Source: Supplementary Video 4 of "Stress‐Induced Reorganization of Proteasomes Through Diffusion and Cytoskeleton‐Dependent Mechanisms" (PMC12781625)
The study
The authors tag proteasome subunits with fluorescent proteins at their genomic loci in human cell lines and image where proteasomes are and how they move, at rest and under stress, including stress from alpha-synuclein aggregates.

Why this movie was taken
It belongs to the nanopipette experiments, in which material is delivered into the cytosol of a single live cell. The cells are HEK293A expressing PSMD14-eGFP (green), a subunit of the 19S regulatory particle of the proteasome. From the text, this movie is most likely the cell pre-treated with Latrunculin A (5 µM, about 10 min), which disrupts actin filaments, before alpha-synuclein aggregates were injected; the file's own caption gives only the video number, so the treatment is not fully certain (the paired movie used Colcemid, which disrupts microtubules). Single panel, HILO (inclined-sheet) fluorescence imaging. The injection site and moment are not marked in the two frames seen. Frame interval and scale are not stated.

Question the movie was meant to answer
How, if at all, does the proteasome signal in the cell change over time when aggregates are injected after actin disruption?

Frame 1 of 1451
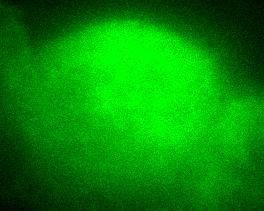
The cell keeps its proteasomes spread diffusely, with no distinct foci at this resolution. PSMD14-eGFP fills a broad, rounded domain and continues more weakly into the surrounding cell body and probably neighbouring cells. The bright domain is probably the nucleus, where proteasomes are often enriched in dividing human cells, but a thick, rounded cell body would look similar in this blurred view. Its brightest part is near saturation, which could hide small clusters.

PSMD14 (Rpn11) is the lid deubiquitinase of the 19S regulatory particle. It cuts ubiquitin chains from substrates as the ATPase ring unfolds them and threads them into the 20S core for degradation. The tag therefore reports 19S particles, whether or not they are capping a core, and says nothing directly about activity. Most proteasomes are known to diffuse freely, which fits this smooth distribution.

The experiment asks whether alpha-synuclein aggregates delivered to the cytosol make this pool gather or redistribute, and whether that needs actin filaments. Latrunculin A, the likely pre-treatment, sequesters actin monomers so filaments disassemble; the unlabelled actin cannot confirm this here. Without a marked injection time, I take this frame as a provisional baseline: a dispersed pool showing no evident response to aggregates.

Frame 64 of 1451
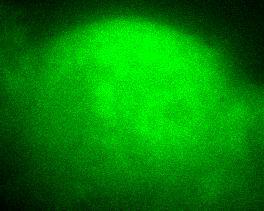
The cell is already being deformed, while its proteasomes stay dispersed. Its free edge moves outward briefly by frame 4 and is back by frame 10. It then jumps outward again between frames 19 and 22, holds there until frame 52, and has mostly sunk back by frame 64. Neighbouring cells barely move, so stage drift is unlikely. A jump, a hold and a slower return fit something pressing on or lifting the cell and then letting go, and a nanopipette approaching is a fair guess; a change of height in the light sheet could look similar. The recording also goes dark at frame 13, shortly before the larger jump, perhaps because the operator paused to adjust something.

PSMD14-eGFP dims while the edge is out and partly recovers as it returns, so this dip follows the cell's shape or height and is not a loss and regain of proteasomes.

The pool also looks uneven: broad proteasome-richer patches surround dimmer areas, including a rounded one in the lower part of the bright domain. That area lasts through the deformation, so it is probably a real structure. A nucleolus would fit, since nucleoli largely exclude proteasomes in other cells (PMC13269222), as would a vacuole or organelle cluster. The patches are too broad to call foci. The nuclear reading is weakened, because the domain reaches the free edge with little visible cytoplasm between.

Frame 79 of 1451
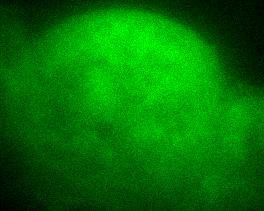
The cell deforms again, more strongly than before. Its free edge has returned nearly to its starting position and holds still from frame 70 to frame 76, then jumps outward by frame 79, about one and a half times as far as in the earlier displacement. The PSMD14-eGFP-rich patches inside shift too, while neighbouring cells stay almost in place, so stage drift is unlikely. A push from the nanopipette or local swelling during delivery could do this, as could a change in the cell's height within the light sheet. A repeat of the same sudden movement favours outside handling over a spontaneous change in the cell. Latrunculin A, if present, would make yielding easier: in isolated kidney glomeruli, a related latrunculin lowered stiffness by about 40% (PMC5152842).

A small, dim pocket also appears at the lower flank of the bright domain, about 15% dimmer than its surroundings. It could be a vacuole, a pipette indentation or fluid lacking proteasomes, but one frame cannot separate these or establish injection.

The proteasomes form no distinct foci, and the patches probably move with the cell rather than by recruitment. The recording goes dark at frame 67 and is dimmer throughout at frame 70, which is an interruption of imaging rather than a change in the cell.

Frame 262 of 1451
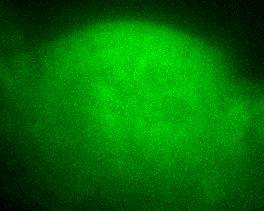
The cell is released and recoils slowly, while its proteasomes stay dispersed. The bulge and the small dim pocket both hold steady until frame 109. By frame 112 the pocket has vanished in a single step and the free edge has begun to drop. The edge then sinks back ever more slowly: most of the recovery is done by frame 140, but it continues past frame 180, with a time constant of roughly 30 to 40 frames, until the edge is about where it began. The PSMD14-eGFP-rich patches move inward with it, and neighbouring cells stay nearly in place.

This order, with the pocket gone first and the shape recovering afterwards, fits a solid object such as the pipette being withdrawn and a viscoelastic cell body relaxing once the load is gone. A step in focus would explain the sudden loss of the pocket, but less easily the long recoil, unless the cell's height then drifted. Simple injected fluid is a less likely explanation for the pocket, because it did not shrink or fill over 30 frames, although the unknown frame interval limits this argument.

The signal recovers as the edge returns, as it did after the earlier displacement, and then declines slowly. The pool also looks smoother; defocus could explain that. No foci form, so recruitment to aggregates is still not evident.

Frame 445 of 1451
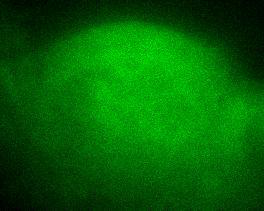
The cell has finished recoiling and keeps its proteasomes dispersed, so the earlier deformations are followed by a quiet period rather than by gathering of the pool. The free edge barely moves. The PSMD14-eGFP-rich patches inside shift and blend slowly, with none tightening into a lasting focus, as expected if mobile proteasomes fill cytoplasm around slowly moving organelles. Small changes in focal height could also alter the patches.

The main domain dims gradually, and the neighbouring cell on the left dims at a similar rate, as bleaching would cause. The region beside the right flank behaves differently: after about frame 330 it hardly fades at all, and it looks slightly broader. Uneven light across the inclined sheet could slow bleaching there, or this cell may be moving slightly further into the sheet and offsetting the loss. Slow drift of proteasomes toward that flank is possible, but the change is too small to claim. Major leakage through a pipette wound is unlikely, since there is no abrupt loss of signal or collapse of the cell.

If aggregates were delivered during the earlier deformations, they have not visibly recruited proteasomes by now; that timing remains a guess.

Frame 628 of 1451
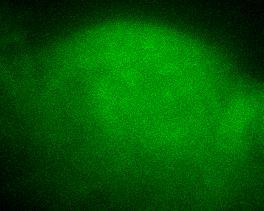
The cell still keeps its proteasomes dispersed, and the main change is a further slow loss of PSMD14-eGFP signal from the central domain. Its free edge barely moves. Faint patches inside appear and blur from frame to frame without any one of them growing steadily, so they fit slow rearrangement of organelles around a mobile pool, or noise, better than recruitment to aggregates.

The fading is gradual and has no step, so bleaching remains the simplest cause. Proteasome breakdown is less likely, because 26S particles usually last for days in other cells.

The region beside the right flank again dims less and now stands out, but mostly because the main domain has faded. A dimmer gap separates the two, so it may be a neighbouring cell with its own pool, or one lit less strongly; this weakens the earlier idea of proteasomes drifting there. Whether aggregates are present still cannot be seen, so the lack of foci does not show that actin loss blocks a response.

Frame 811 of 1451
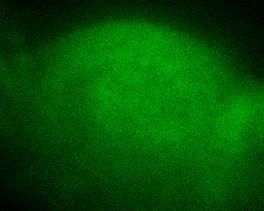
The cell changes little: its proteasomes stay dispersed, its free edge holds its position, and the PSMD14-eGFP signal in the central domain keeps fading slowly. No patch persists and tightens from frame to frame, so nothing here looks like proteasomes being captured on aggregates. This steadiness also argues against ongoing swelling or collapse, as if the cell has stayed intact since its earlier deformation.

The rounded proteasome-poor area in the lower domain is still there, only about 2% dimmer than its surroundings, half the contrast it had early on. Its lasting position fits the same organelle or nucleolus, now slightly further from the plane of the light sheet, better than a structure that comes and goes.

The region beside the right flank keeps its shape and now nearly matches the main domain in brightness. It does not spread or move, which fits a separate, less bleached pool better than proteasomes gathering there. If aggregates have been delivered, any response is too small or too slow to see here.

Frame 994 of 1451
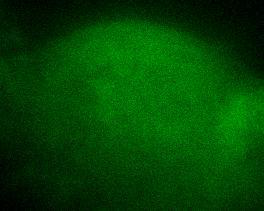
The cell remains in the same quiet state: its proteasomes stay dispersed, its free edge holds, and PSMD14-eGFP in the main domain fades slowly without a step. The fine mottling in the upper domain changes from frame to frame, and no spot in it lasts as proteasomes held on an aggregate should.

The most stable internal feature is a contrast on the domain's left side, where a proteasome-richer patch borders a dimmer area throughout the interval, about 1.4 times as bright as it. Because it lasts while the finer mottling changes, it probably marks a real boundary, such as the edge of the nucleus or of a large organelle, though its identity cannot be settled without a nuclear marker.

The region beside the right flank now outshines the main domain, but keeps its place and roughly its shape. It still fades a little in absolute terms, so slower bleaching there explains this better than recruitment, which should make it grow or tighten.

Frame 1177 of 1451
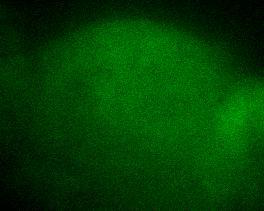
The cell stays quiet: its free edge holds, and its proteasomes remain a dispersed pool that fades a little further without a step. Slightly richer patches of PSMD14-eGFP in the upper and central domain change from one frame to the next, and none persists and tightens as a cluster captured on an aggregate should.

The boundary on the domain's left side lasts through the whole interval. It looks softer in single frames as the cell dims, but the proteasome-richer patch stays about 1.4 times as bright as the area beside it. So the proteasomes keep the same large-scale layout while the signal falls, which fits a stable nucleus or large organelle shaping the pool.

The region beside the right flank stays brighter than the main domain, although it too fades slowly. Its bright part now stretches along the upper side of a dimmer area, so it begins to read as a curved band rather than a blob. It keeps the same peak position and does not tighten. That still favours a separate, less bleached pool, probably a neighbouring cell changing shape or height a little, over recruitment.

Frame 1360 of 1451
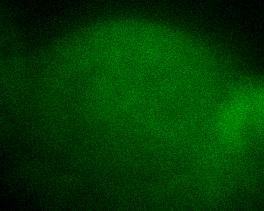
The cell shows no new response: its proteasomes remain dispersed, its free edge holds, and the PSMD14-eGFP signal of the main domain fades only slightly further. The faint richer patches in the upper domain still come and go without one tightening into a focus, so there is no sign of proteasomes being held on aggregates. The richer patch at the left boundary varies in sharpness between single frames, but its contrast with the dimmer area beside it stays almost the same across the interval. A lasting structure seen through growing noise explains this; no movement or loss of the structure is needed.

Beside the right flank, the brighter proteasome pool now reads clearly as an arc bordering a dimmer area. This could be cytoplasm curving around an organelle, vacuole or proteasome-poor nucleus in a neighbouring cell. Its peak does not tighten, so recruitment there remains unlikely, although weak or small clusters would be lost in this blur.

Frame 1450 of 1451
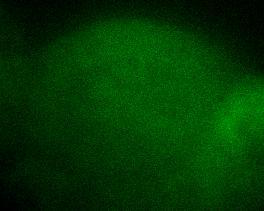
The cell ends the movie as it has been since its early deformations: its proteasomes are dispersed, its free edge holds, and no lasting PSMD14-eGFP focus forms. The faint mottling in the upper domain changes from one frame to the next, so it does not mark captured proteasomes.

The arc-shaped pool beside the right flank varies slightly in outline and ends a little dimmer. It still borders the proteasome-poor area, which fits a lasting structure in a probable neighbouring cell. A pool gathering on aggregates should tighten and brighten instead; bleaching or a small height change explains this better.

Overall, the movie shows repeated early deformations followed by slow fading, without visible proteasome gathering. That would fit a response that needs actin filaments, if aggregates arrived and Latrunculin A acted. Neither is visible here, and weak clusters could be lost in the blur, so the inference needs the matching injection without the drug.

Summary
The proteasome degrades ubiquitin-tagged proteins, and PSMD14-eGFP marks its 19S regulatory particle without reporting its activity. In this cell, probably treated with Latrunculin A, the pool stays dispersed from frame 1 to frame 1450. In other work proteasomes diffuse rapidly within cytosol and nucleoplasm (PMC13269222), which fits such a smooth pool with broad patches around organelles.

The only abrupt events are mechanical and early. The free edge moves out briefly at frame 4, jumps out between frames 19 and 22 and holds until frame 52, then jumps about one and a half times as far between frames 76 and 79 and holds until frame 109. The largest jump comes with a small proteasome-poor pocket, which vanishes by frame 112, before the edge recoils slowly past frame 180. Nanopipette contact and release is a plausible cause, but a change in cell height could look similar. Imaging also goes dark at frames 13 and 67, some 10 frames before each large jump.

The cell then holds its shape while its signal falls to about 40% of its level after the recoil, most simply by bleaching. A pool beside the right flank, probably in a neighbouring cell, fades less, outshines the main domain by frame 994 and reads as an arc from about frame 1100. No patch becomes a lasting focus.

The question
The movie answers this partly. The proteasome signal shows no visible gathering: it remains dispersed in frames 1, 262, 628, 1177 and 1450, and the slow, stepless fading looks like bleaching rather than a response. Early dips in signal follow the edge's movements. In Video 1 of the same study, whose exact condition I could not confirm, bright foci do emerge from about frame 500 and reach 50-80% above their surroundings; nothing here exceeds the steady texture of under 10%. A compact cluster 20% brighter than its surroundings should have stood out, but one 10% brighter would not. The arc at the right flank becomes relatively brighter but does not tighten into a focus, so recruitment there is unlikely though not excluded.

The movie cannot show that actin loss prevents a response. Aggregates and actin are unlabelled, injection is unmarked (the displacement held from frame 79 to 109 is only a candidate), and weak clusters could be lost in the blur. A matched injection without the drug is needed.

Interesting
First, the cell is deformed repeatedly, and after the largest event the pocket disappears at once while the shape recovers with a time constant of roughly 30 to 40 frames (frames 112–180 and beyond). It behaves like a viscoelastic body unloaded by a withdrawn pipette, and may reseal even with weakened cortical actin. I am sure of the shape changes and their order, and unsure of their cause. Filming the pipette with a membrane dye and a calcium sensor, with and without Latrunculin A, would test this and show whether actin loss slows the recoil.

Second, the right-flank pool hardly fades between about frames 330 and 520, while the main domain and the left neighbour do, and it gradually becomes an arc around a proteasome-poor area (clear from about frame 1100). It could be a less illuminated neighbour, or a cell slowly reshaping into the light sheet; perinuclear accumulation is less likely. I am confident of the relative change only. Membrane and nuclear markers with z-stacks would separate these.

Third, a proteasome-richer patch borders a dimmer area on the main domain's left side with nearly constant contrast throughout, and a rounded proteasome-poor area lies in the lower domain, its contrast weakening slowly. They probably mark large organelles or parts of a nucleus; confidence in identity is low. Nuclear and organelle dyes would identify them, and photobleaching recovery would show whether proteasomes exchange across the boundary.

